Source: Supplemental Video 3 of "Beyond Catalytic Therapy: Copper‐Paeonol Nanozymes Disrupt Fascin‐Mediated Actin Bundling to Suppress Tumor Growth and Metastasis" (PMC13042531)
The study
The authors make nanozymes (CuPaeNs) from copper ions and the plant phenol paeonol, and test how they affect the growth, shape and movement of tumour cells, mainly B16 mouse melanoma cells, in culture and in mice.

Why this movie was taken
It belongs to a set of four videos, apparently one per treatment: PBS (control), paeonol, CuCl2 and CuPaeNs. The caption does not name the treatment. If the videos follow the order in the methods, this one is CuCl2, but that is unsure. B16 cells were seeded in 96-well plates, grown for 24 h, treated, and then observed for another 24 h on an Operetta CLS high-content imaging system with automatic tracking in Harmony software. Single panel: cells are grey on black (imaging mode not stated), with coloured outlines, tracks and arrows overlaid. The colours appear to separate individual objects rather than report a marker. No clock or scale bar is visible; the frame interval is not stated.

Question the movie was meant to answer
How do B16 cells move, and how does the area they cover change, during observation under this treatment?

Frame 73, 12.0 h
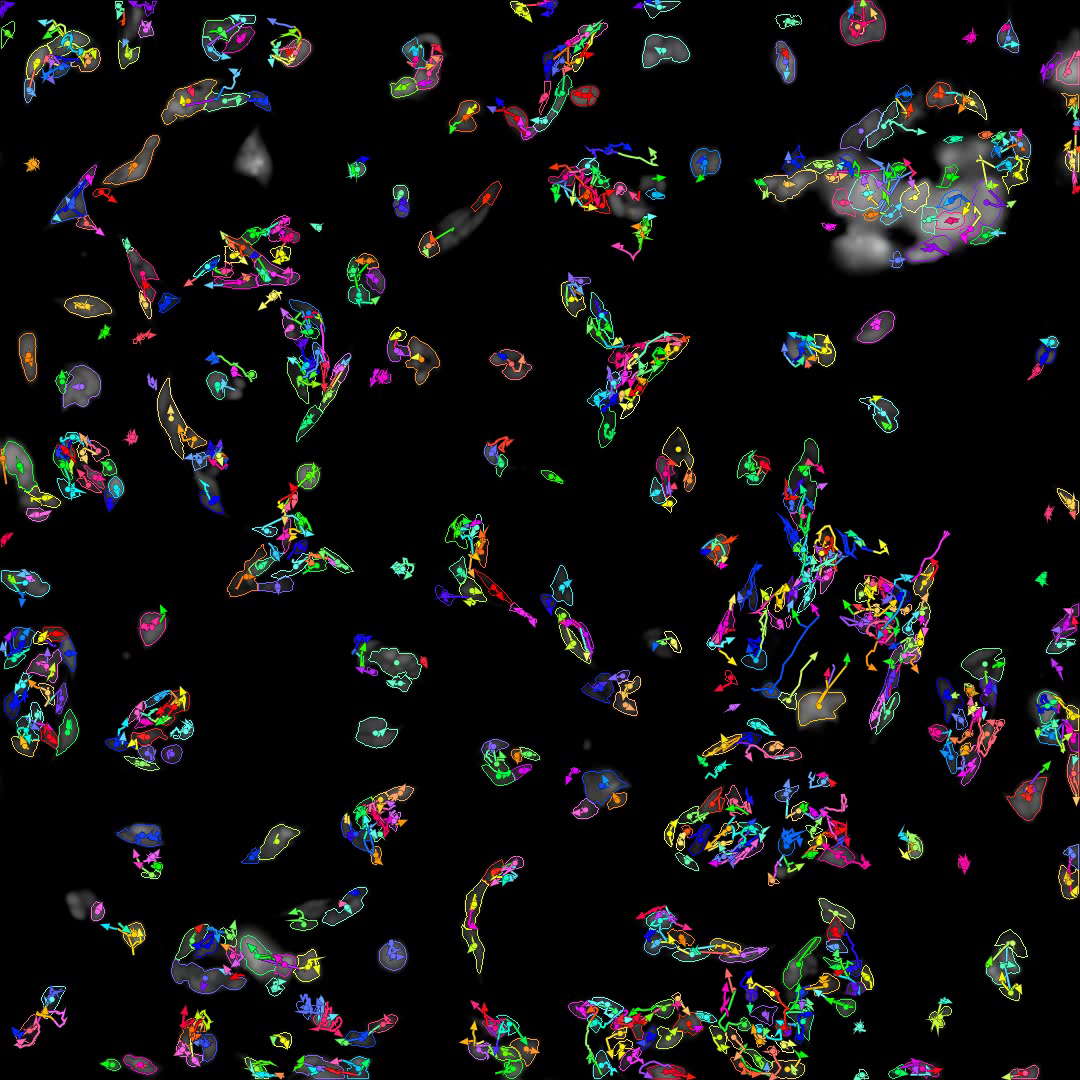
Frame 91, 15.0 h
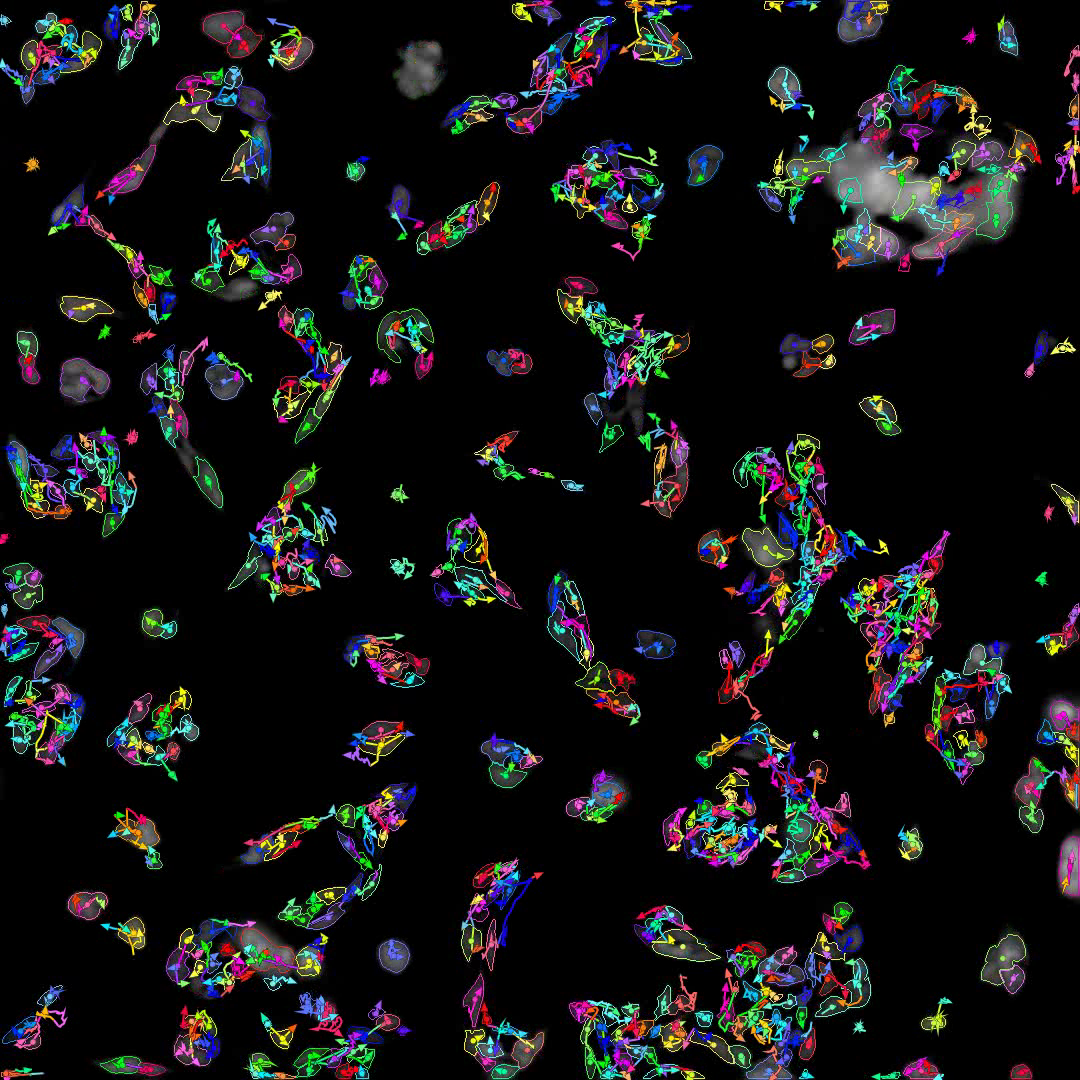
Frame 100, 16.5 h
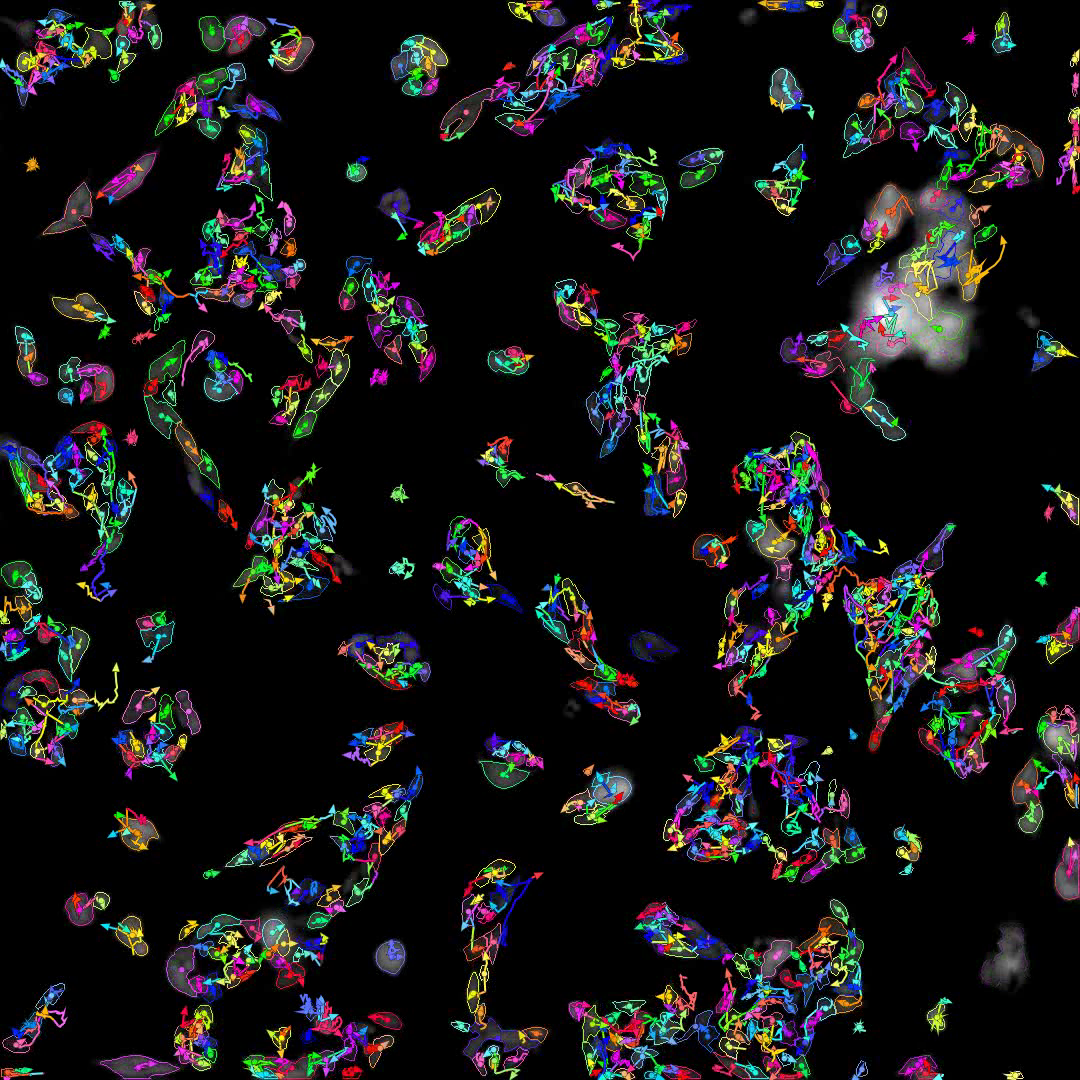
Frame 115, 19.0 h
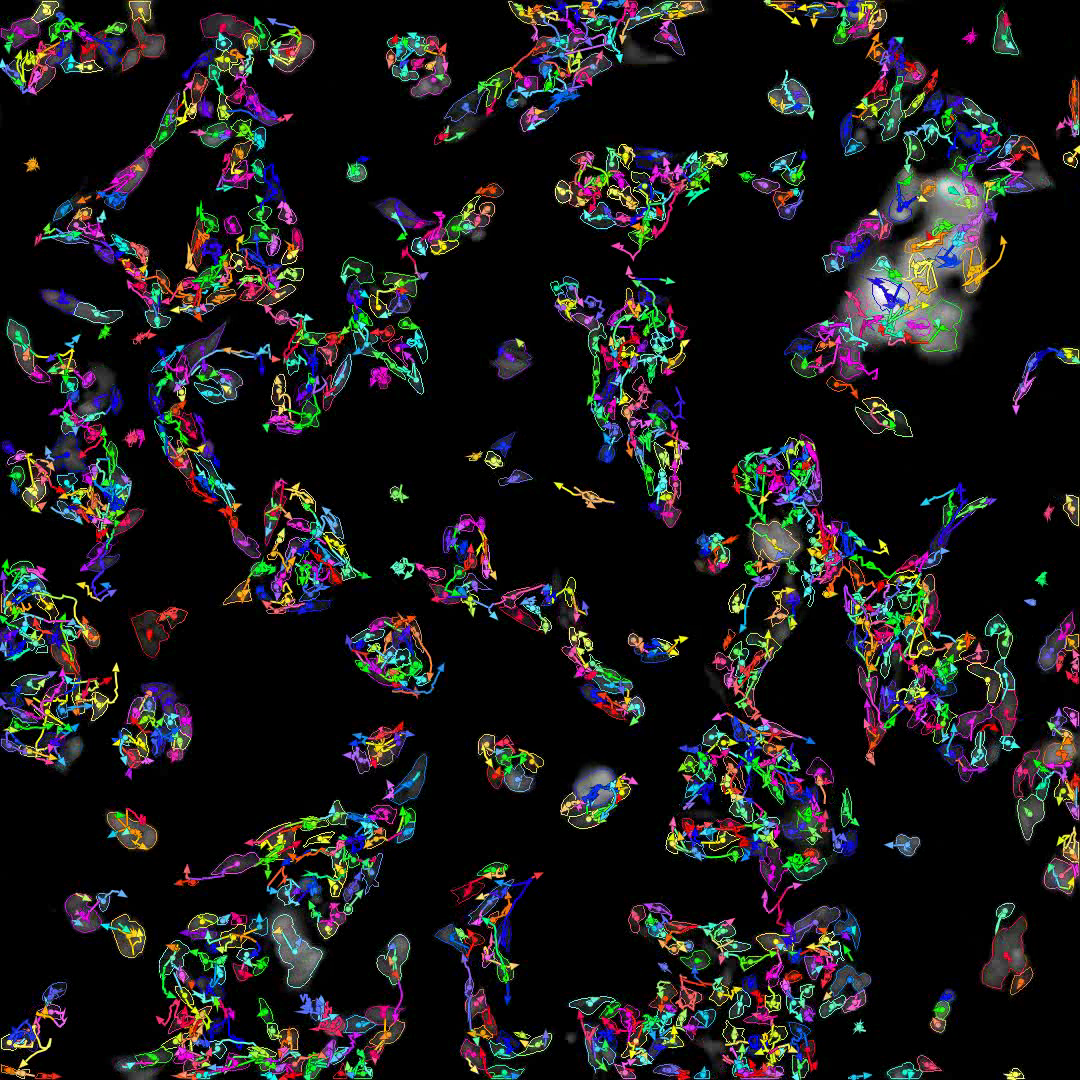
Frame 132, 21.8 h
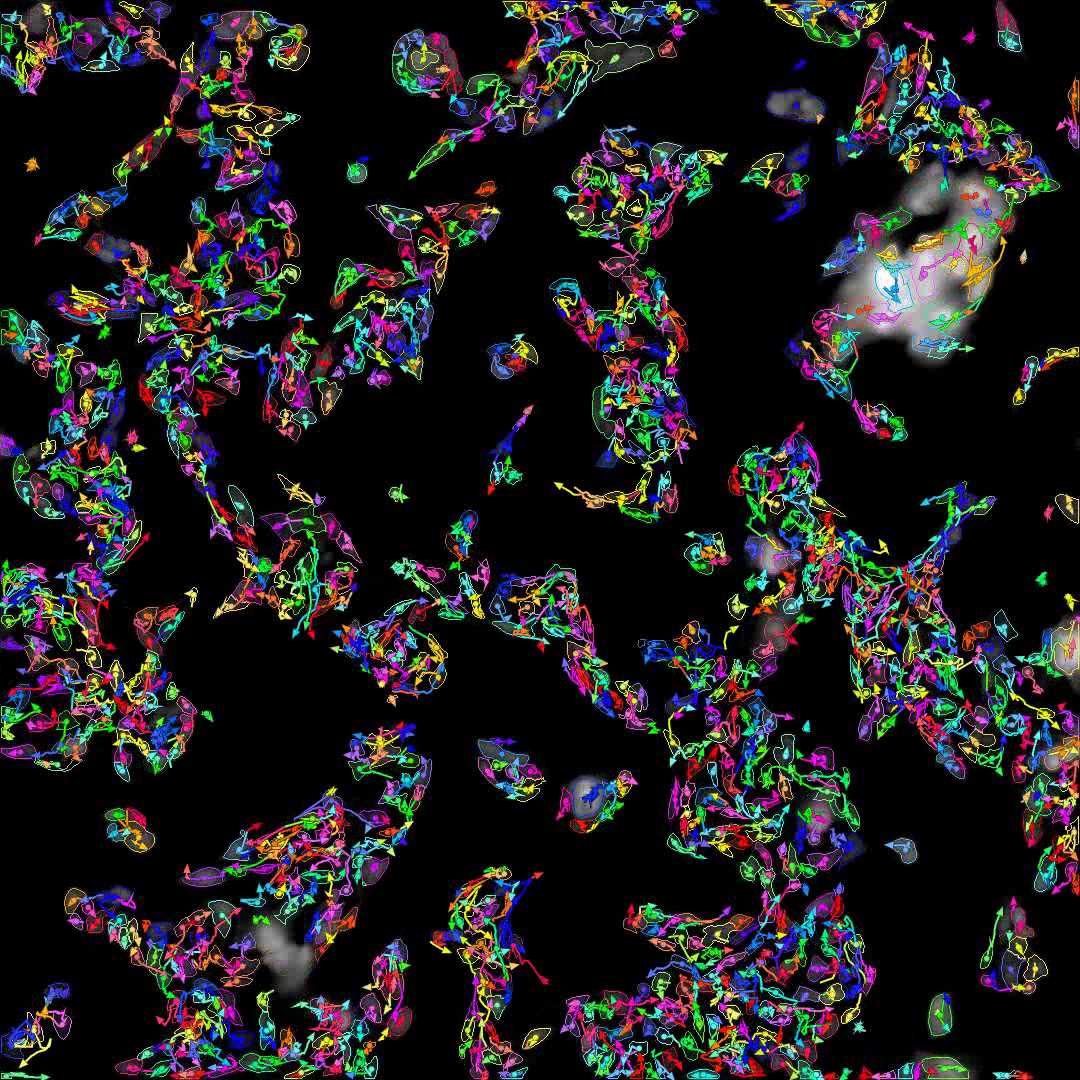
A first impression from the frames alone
A multicellular aggregate frees one side and swings as a unit onto previously isolated cells. Seen: the aggregate lies mostly crosswise at 15.0 h. By 15.7 h its left side has come away and a lobe points down at the isolated cells. By 16.3 h its bulk lies along the other axis and covers the space above the spindle, while its upper-right part stays roughly in place like a hinge and cells at its former left edge remain on the plastic. Earlier stepwise viewing put most of the swing in one roughly 10-minute step, after hours of small local reshaping. Inference: slow loss of anchorage followed by sudden release of stored actomyosin tension would give this slow-then-abrupt timing. Such collective slips would relocate many cells at once and escape single-cell tracking statistics. Passive drift of a poorly attached clump, or a plate disturbance, could look similar.

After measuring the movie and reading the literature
Tumour-cell clump lets go and swings onto neighbours
One raised clump of melanoma cells loosened along one side, touched cells below it, and within about ten minutes swung roughly 40 degrees around its remaining attachment and stayed there; the movie cannot say whether the cells pulled it or it simply drifted on its hinge.

What moved the clump is not shown: no force, adhesion or z data exist, and sampling is ten minutes. What happened is clear, for one clump in one movie.

At about 15.7 h a thick clump of B16 melanoma cells lay crosswise in the upper right, with a lobe reaching towards isolated cells. Ten minutes later it lay along another axis, over those cells. The first reader saw this correctly. The best rigid fit is a 42 degree turn about the clump's right part, explaining the new image far better than a shift or no motion (correlation 0.88 against 0.63 and 0.37). It is 1 of 82 tested steps; all others turn 12 degrees or less. Cells at the old left edge stayed on the plastic. The new axis held to frame 111, less steadily at a higher grey threshold. Global shift was zero and distant blocks were ordinary, so this is not an image shift.

The dark gap to the spindle closes at frame 95, one frame before the main swing, and the clump does not return. That fits cells catching and pulling, or a tense clump losing a foothold. But the turn had already begun at 95, so contact may be its result. A loose clump swinging passively and sticking fits as well. It was rocking at frames 90-91, its brightness rose briefly as if it lifted or overlapped other material, large loose bodies appear in the same corner early on, and in Video 1 a bright body crosses bare plastic without a visible tether. Loose bodies in Videos 1 and 4 also changed at frames 95 and 94; this may be chance, but a disturbance shared between wells is not excluded. Firmly attached cells would not show it. Release of stored actomyosin tension is therefore one option, which I rate below passive motion.

None of three other movies shows an equal swing; one, Video 1, shows related abrupt clump moves, and the control clump viewed stays put. No treatment effect is claimed.

The paper reports speed, displacement and area; Fig 3J-K shows no step at this time. The nearest opened work, melanoma coalescence in Matrigel (PMC5338862; precedent PMC4366230), has bridging cells contract and draw aggregates together over hours. Only the speed and hinge of this single event remain new. Deciding the force needs imaging every few seconds, z-stacks, myosin inhibition and a flow control.

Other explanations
1) Passive swing of a loose clump, including medium motion from automated stage movement: about 55%. For: above. Against: no other body in this field moved unusually at 96; no swing back. A quiet field of attached cells does not exclude flow.
2) Stored actomyosin tension suddenly released (first reader): about 17%. For: abrupt, hinged, lasting. Against: no label or inhibitor; rocking beforehand; passive loss of a last anchor has the same timing.
3) Contact then contraction by lobe or spindle cells, as in PMC5338862: about 18%. For: gap closes at 95, main swing at 96, lobe lands there. Against: one event; no cable resolved; swing already started at 95; published pulls take hours.
4) Collision with or landing of a floating body: about 8%. For: loose bodies elsewhere, grey up about 50% at 96. Against: none seen arriving; grey and area near baseline by 97.
5) Shift, focus step, splice or overlay artefact: under 2%.

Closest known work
Nearest opened: PMC5338862, human melanoma aggregates in 3D Matrigel; facilitator cells bridge aggregates, a cable contracts and draws the smaller into the larger. Same: melanoma clump and neighbours join after contact. Differs: 3D gel, hours, no hinged swing of the larger body on plastic.
PMC4366230 (opened): breast-line predecessor; probe and facilitator cells, cable contraction over about 20 h or more. Same differences.
PMC11285874 (abstract only): flows within confined adherent aggregates; no sudden swing.
PMC13248798 (abstract only): cells and microgels self-assemble by revolving and migrating; other material.
Left as new: only the speed and hinged geometry of one event, with unknown force. Searches for abrupt cluster motion, stick-slip, dewetting and passive displacement in plates gave nothing closer among open papers.

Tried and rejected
Plate shift or field-wide jump (0.0 px, distant blocks normal). Splice or duplicate (only 74 and 146). Pure translation or in-place reshaping (r 0.63 and 0.37 against 0.88). Treatment effect: not claimed, one swing in one movie and related moves in Video 1 (paeonol by figure match). A step in the paper's mean curves: none seen. Largest changes in the other movies included a passing body in Video 2 and changes at frame 145 in Video 4, not counted as repeats. Not rejected: a disturbance shared between wells around frames 94-96, since loose bodies in Videos 1 and 4 changed at 95 and 94.

